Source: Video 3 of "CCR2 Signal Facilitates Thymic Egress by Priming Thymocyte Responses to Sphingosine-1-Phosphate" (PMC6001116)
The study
The authors ask whether the chemokine receptor CCR2 plays a part in the export of mature T cells from the mouse thymus, comparing normal mice with Ccr2 knockout mice. They study the most mature CD4 single-positive thymocytes (called SP4: CD69-negative, Qa-2-positive).

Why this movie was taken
It is one condition of a two-dimensional migration assay; companion movies show no chemokine, S1P (sphingosine-1-phosphate) alone, and S1P plus CCL2. Sorted SP4 cells from both genotypes share one fibronectin-coated glass-bottom dish. Red cells are CCR2+/+ (wild-type), green cells are CCR2-/- (knockout); the colours are cell-labelling dyes (TAMRA red, CFSE green), not activity reporters. CCL2, the main CCR2 ligand, is mixed evenly through the medium at 100 ng/ml, so there is no intended gradient; the caption mentions no S1P. Single confocal time-lapse view, one frame every 20 s for 20 min, with a clock at top right. No scale bar is visible.

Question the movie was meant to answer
How do wild-type and knockout cells move in uniform CCL2, and do the two differ in speed, distance or direction?

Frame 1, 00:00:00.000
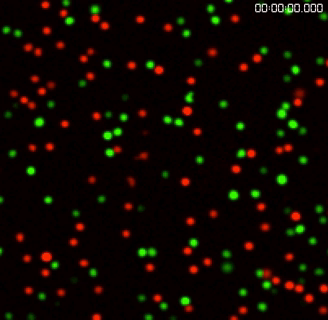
These are the most mature CD4 single-positive thymocytes, the SP4 cells, which are nearly ready to leave the thymus. Export is known to depend largely on S1P sensed through S1PR1; the question here is whether CCR2 adds to the cells' motility. CCR2 is a Gi-coupled receptor. In other leukocytes, CCL2 binding activates PI3K and Rac-type signalling, which drives actin assembly at a leading edge, while integrins grip fibronectin and myosin pulls up the rear. Because CCL2 is uniform, it gives no intended direction: a response should appear as faster or more persistent random movement (chemokinesis), not a shared heading. The CCR2-/- cells cannot use this receptor but share the dish, so they serve as an internal control.

At time zero, TAMRA-labelled wild-type and CFSE-labelled knockout cells are well intermixed, in similar numbers, as singles and small groups. Nearly all are compact and round, so few show obvious front-rear polarity. A couple of wild-type cells look drawn out and one knockout cell looks indented, perhaps crawling shapes or touching neighbours. Dim cells probably carry less dye or sit above the focal plane, loosely attached. One frame cannot reveal speed, so neither genotype yet shows an advantage.

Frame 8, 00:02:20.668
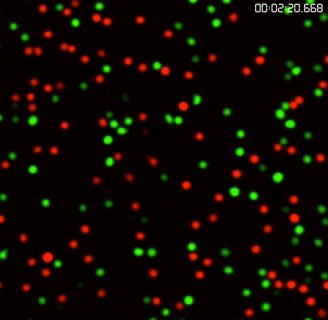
The population is still settling onto fibronectin, and round cells of both genotypes mostly jostle rather than crawl. About four-fifths moved less than one body diameter in 2 min 20 s; the fifth or so that went further included both genotypes. Several cells arrived from above: blurred TAMRA-labelled cells and at least two CFSE-labelled cells sharpened as they came into focus. This supports the earlier idea that some dim cells were loosely placed, though small cells that stayed dim and nearly fixed probably just carry less dye.

Many cells of both genotypes edged rightward, but neighbours often differed. Uniform CCL2 offers no cue for a shared heading, so gentle flow probably gives the bias. Once the shared part is subtracted, the cells spread as an undirected random walk, which fits thermal jostling of weakly attached round cells better than crawling. Clearer motility comes from shape: one drawn-out wild-type cell stretched and advanced by about one and a half diameters with a trailing tail, while the indented knockout cell elongated and then became more compact, so remodelling does not require CCR2. Neither genotype has a clear advantage yet.

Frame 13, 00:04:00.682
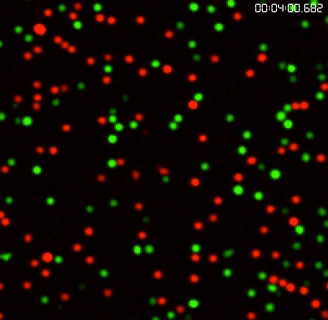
Most cells of both genotypes remain round and move only about a body diameter or less, so uniform CCL2 has not set off obvious population-wide crawling. A rightward bias shared by many wild-type and knockout cells again suggests passive drift, although some cells moved left or barely moved.

The drawn-out wild-type cell is the clearest crawler. It travelled nearly two body diameters, alternately stretching and shortening, and ended beside a dim knockout cell. That rhythm fits actin-driven protrusion followed by myosin-driven rear retraction. A neighbouring wild-type cell also changes shape but advances less. Knockout cells remodel too: one near the left edge is pointed, and another in the lower half became elongated, so CCR2 is not required for polarization.

Two more wild-type cells settled from above, sharpening from faint blurs; one is unusually large. A large wild-type cell met a knockout cell, and a knockout pair rotated together, probably through weak adhesion. A few wild-type crawlers do not establish a genotype difference.

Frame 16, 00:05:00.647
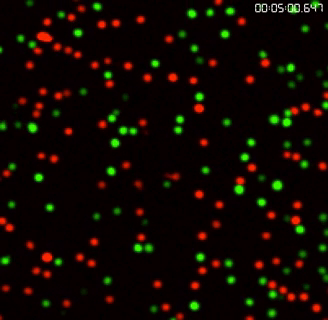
A brief flow, or a jolt to the dish, probably swept the cells late in this interval. Nearly all of the downward displacement occurred in the last 20 s, when about four-fifths of wild-type cells and three-quarters of knockout cells jumped together by up to about a body diameter. Roughly a tenth, of both genotypes, stayed nearly fixed, including a large knockout cell beside a displaced wild-type neighbour, so the whole view did not simply move. The stationary cells are probably held more firmly, perhaps by integrins on fibronectin, while the majority are barely anchored. This strengthens the drift interpretation, and net displacement now exaggerates motility.

Shape separates active cells from displaced ones. The wild-type crawler broadened, then stretched past the dim knockout cell, its body leading and a thin tail trailing, consistent with a rear slow to release. The elongated knockout cell pivoted and rounded up, and the pointed one also compacted, so CCR2-deficient cells can retract too. The unusually large wild-type cell progressively elongated; it may be polarizing or may be two touching cells. More cells of both genotypes settled into focus.

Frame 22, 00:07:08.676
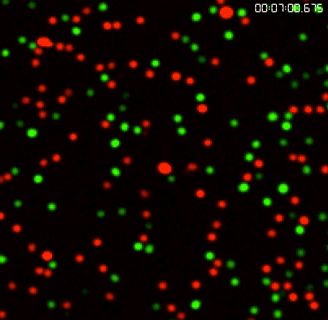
The main population still looks poorly anchored, and weak drift plus undirected jostling, rather than crawling, explains most displacement. Wild-type and knockout cells alike edge rightward, typically by less than half a body diameter, while neighbours of both genotypes hold still or wander other ways. Two very large wild-type cells, or clumps, sank onto the dish. The central one slid sideways by nearly a small-cell diameter per frame while still blurred, then slowed as it sharpened. That fits medium flowing above the surface, faster than near the glass.

The wild-type crawler moved nearly three body diameters, farther than any other tracked cell, leaving the dim knockout cell behind. It stretched with a thin tail, then drew that tail in and became compact and lobed, as expected when myosin-driven contraction frees the rear. Its dim wild-type neighbour bent and advanced about half as far, so it may be crawling too. A knockout cell at the left edge briefly elongated, then compacted and edged left, against the drift, so shape change again occurs without CCR2. Strong crawling remains confined to rare wild-type cells, too few to establish a CCR2 effect.

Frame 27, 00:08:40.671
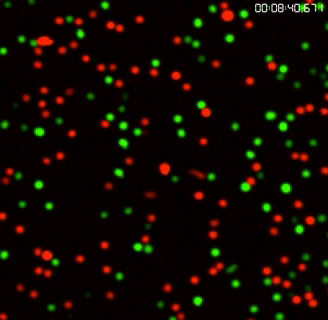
Most SP4 cells still rest rather than crawl. Round cells of both genotypes typically shift by about half a body diameter, often rightward but with some moving left or barely at all, which fits continued weak drift. The central, very large wild-type cell or clump settles and then holds its place.

The wild-type crawler keeps cycling its shape and gains about one and a half body diameters, still the farthest of the tracked cells. It branched, stretched, shortened into a lobed form, then stretched again with its thin end trailing. Competing actin protrusions probably cost it persistence. Its dim wild-type neighbour also bends and elongates with little progress.

The most informative change is in the dim knockout cell in the lower right that elongated around 04:00 and rounded up by 05:00. It was round again until about 08:00, then drew out into a spindle over the last 40 s, barely advancing. A second cycle in the same cell shows that polarity can be rebuilt repeatedly without CCR2, though elongation alone is not migration. Neither genotype shows a clear advantage.

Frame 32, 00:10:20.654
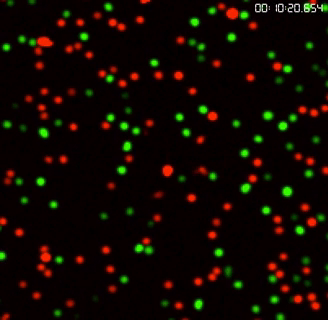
Most SP4 cells of both genotypes remain round and show slow, weakly directed displacement, so ten minutes in uniform CCL2 has produced no obvious chemokinetic burst. A mild rightward bias persists in many cells, probably residual drift, but some go against it. One round wild-type cell below the crawler moved left by about a body diameter in uneven steps, and a round knockout cell moved left by somewhat less. With so many loosely held cells, a few such excursions are expected from random jostling alone, so without polarity they are weak evidence of active movement.

The wild-type crawler drew itself in within about 20 s, then stretched again, and ended with a compact body and a thin tail. Its front barely advanced beside a knockout cell, so it remodelled more than it migrated. Its dim wild-type neighbour gained more than one body diameter, over twice the typical cell and among the farthest of all, while staying elongated; it is probably a second crawler. The knockout spindle shortened and swung upright with little travel, suggesting that its polarity was not stabilized. One wild-type cell became briefly pointed around 10:00. Neither genotype clearly leads.

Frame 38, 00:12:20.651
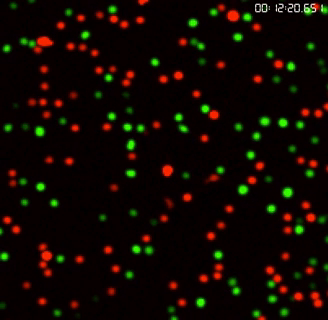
Three polarized cells now cover ground, and one of them lacks CCR2. The crawler's dim wild-type neighbour advanced steadily by about two body diameters, turning from lengthwise to steeply angled as it went, which confirms it as a second, slower crawler.

The original crawler covered a similar distance. It spread, stretched with a tail by 11:00, then kept its tail and progressed mainly after 11:20, its front turning toward the knockout cell ahead. That round cell shifted by more than a body diameter as the crawler closed in; it was probably pushed, though drift or its own motion could contribute.

The knockout spindle moved nearly as far, about one and a half body diameters, in two downward steps before 10:40 and 11:20 while drawn out along that line. It rounded up by 11:20 and then slowed, as expected if the rear released and contraction ended the polarity. This looks like a short bout of crawling, although rolling could contribute. Two other knockout cells are elongated by the end. Most round cells of both genotypes only drift or stay put. Sustained crawling is still seen only in the two wild-type cells, too few to establish a CCR2 effect.

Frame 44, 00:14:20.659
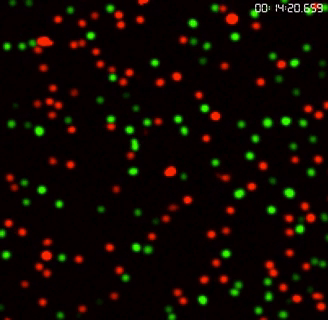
Wild-type crawling persists but remains rare. The original crawler paused until about 13:00, then gained roughly one body diameter. Its tail swung from below-left to above-left as its heading turned from upward to slightly downward, probably because a new actin-rich front became dominant while the old rear still gripped. The knockout cell ahead kept moving away after the crawler turned, up and then slightly left by about a body diameter in total, against the usual drift. Pushing alone therefore no longer explains its motion; it may be moving slowly itself.

The second wild-type crawler slowed, advancing less than a body diameter as it compacted and re-stretched lengthwise, so its persistence was not maintained. One knockout cell sharpened into a spindle by 12:40, then rounded up within a minute, again remodelling with little travel.

Most round cells of both genotypes still drift weakly rightward, notably a mixed patch toward the left, while a touching wild-type pair separated in different directions. Uniform CCL2 still produces no population-wide response or clear genotype difference.

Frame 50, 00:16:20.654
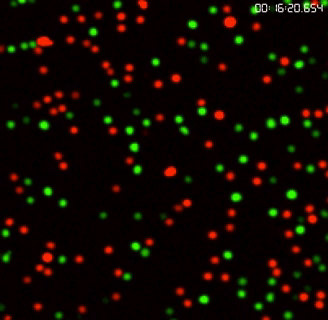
Polarity is collapsing in the most active SP4 cells: both wild-type crawlers lost speed. The original crawler stretched strongly until about 15:00, pulled in its tail by 15:20, then lengthened again at a new angle before rounding up by 16:20. It gained less than a body diameter. Probably no single actin-rich front became dominant, and myosin contraction finally drew the cell in. The second crawler elongated repeatedly but moved less than a body diameter, ending compact against a round wild-type cell.

Knockout cells show the same shape cycle. The left-edge cell that was pointed around 04:00 and elongated soon after 05:00 had long been round; it began to bulge at 15:20, drew out into a thin spindle by 16:00, then compacted with a short projection remaining, barely travelling. So the same knockout cell can repolarize after minutes at rest. Another, in the left-central cluster, went from elongated to round.

The knockout cell ahead of the crawler shifted back down and right, weakening the earlier suggestion of its own steady movement. Elsewhere, round cells of both genotypes shift in mixed directions, so uniform CCL2 still shows neither sustained chemokinesis nor a clear genotype difference.

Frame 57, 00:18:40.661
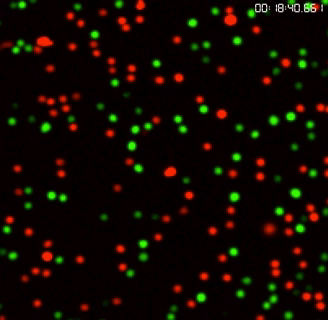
Sustained crawling has nearly faded, leaving brief shape changes on top of jostling and weak drift. In the lower-centre, several round wild-type and knockout cells ended up further right. One wild-type cell covered more than one and a half body diameters in uneven steps with a pause, and a nearby knockout cell about one, while others close by stayed put or edged left. Irregular steps without visible polarity fit loosely held cells, carried partly by weak flow, rather than a CCR2 response.

The dim second wild-type crawler briefly lengthened around 16:40, then parted from its round neighbour; each moved less than about a body diameter. A wild-type cell coming into view at the left edge was drawn out from about 17:40.

Knockout cells still remodel: the left-edge cell withdrew its projection and was round by 18:20, while one left of centre stretched at 17:00 and rounded by 18:00, with little net travel. Actin and myosin probably drive these cycles without CCR2, but fronts do not last.

A large wild-type cell or clump began settling from above around 17:20, so not all cells have had equal time on fibronectin. Neither genotype clearly leads.

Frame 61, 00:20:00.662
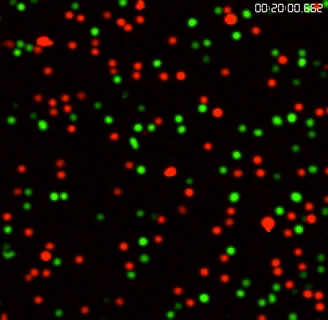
The 20 min recording ends with short-lived remodelling and weak motion rather than sustained crawling. The shape changes are now clearest without CCR2: the bright knockout cell left of centre, which had rounded up by 16:20, stretched again by 19:20, then tilted and stayed oblong to the end, moving only about half a body diameter. The left-edge knockout cell, a spindle at 16:00, spread into a lobed shape by 20:00. These are repeat cycles in cells that had already remodelled. Actin protrusion is probably continuing, but without a stable front and adhesion it yields little migration.

The large wild-type cell or clump that was settling sharpened by 19:00. Its small downward point from 19:20 is probably an imaging effect rather than a protrusion, because similar points, also facing down, mark very bright clumps in companion movies without CCL2.

The rightward bias has almost gone: round cells of both genotypes shifted by about a third of a body diameter, some right, some left. Uniform CCL2 has therefore produced no visible population-wide chemokinesis, and the two genotypes moved equally far in this interval.

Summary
SP4 thymocytes migrate by assembling actin at a front, gripping fibronectin through integrins and contracting the rear with myosin; in other leukocytes, CCR2 can drive this through Gi signalling. Here, most cells of both genotypes stayed round in uniform CCL2. They jostled by about a fifth of a body diameter per 20 s, with a rightward drift that faded toward the end. With drift subtracted, the typical cell spread like an undirected random walk, so most displacement was probably passive. A jump just before 05:00 carried about 80% of cells downward by up to a body diameter, probably a flow or jolt. New cells or clumps kept settling, including a large wild-type one after 17:20.

Two wild-type cells clearly crawled. The first began drawn out and travelled roughly eleven body diameters net of drift by 20:00, mostly before 14:20, cycling between stretching and tail retraction until it rounded up by 16:20. The second covered about six, most clearly from 10:20 to 12:20, then slowed. A few knockout cells elongated and rounded up repeatedly, notably around 04:00, 08:40, 12:40, 16:00 and 19:20. Most barely travelled, but the lower-right one moved over one and a half diameters between 10:20 and 11:20. By 20:00, brief remodelling and jostling remained.

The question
This movie answers the question only partly. In uniform CCL2, wild-type and knockout cells have the same median step (0.22 body diameters per 20 s) and similar 3 min displacement (about 0.75 and 0.71 diameters, the 05:00 jump excluded); frames at 00:00, 05:00, 10:20, 14:20 and 20:00 show mainly round cells of both. Wild-type cells drifted rightward slightly faster (about 0.15 against 0.10 diameters per minute). This small difference, in one dish without dye swap and along a shared drift, cannot be assigned to CCR2. The sustained crawlers were both wild-type, but two cells cannot establish an effect. In the companion no-chemokine movie the two genotypes also matched, with steps about a tenth shorter in both, so nothing here shows a CCR2-dependent response to CCL2 alone. It cannot test whether CCR2 matters alongside S1P.

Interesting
1. Rare crawlers stand out from a largely round population. They may be a distinct state or a minor contaminating cell type. The first was already elongated at 00:00, and long-lived elongated cells were at least as frequent without chemokine, so CCL2 probably did not create that shape; whether it makes such cells travel further is open. I am confident that they crawl, not why. Repeat with dyes swapped, and stain tracked cells for maturity and lineage markers.

2. Individual knockout cells change shape more than once, usually without travelling. Polarization does not require CCR2, whereas stable fronts or productive adhesion may be limiting. Monocytes with Gi signalling blocked likewise protrude without migrating (PMC3355119). I am confident about the shape changes, moderately about the interpretation. Image F-actin and myosin, and vary fibronectin or integrin activation.

3. A few cells held almost fixed positions for 20 min, even through the 05:00 jump, including a wild-type cell near the top and a bright knockout cell at lower right, while most neighbours wandered. This suggests variable adhesion, independent of CCR2; I am moderately sure. B lymphocytes on fibronectin likewise range from floating to firmly attached (PMC8880896). Apply controlled flow with and without integrin-blocking antibodies, adding inert beads to separate drift and thermal jostling from crawling.

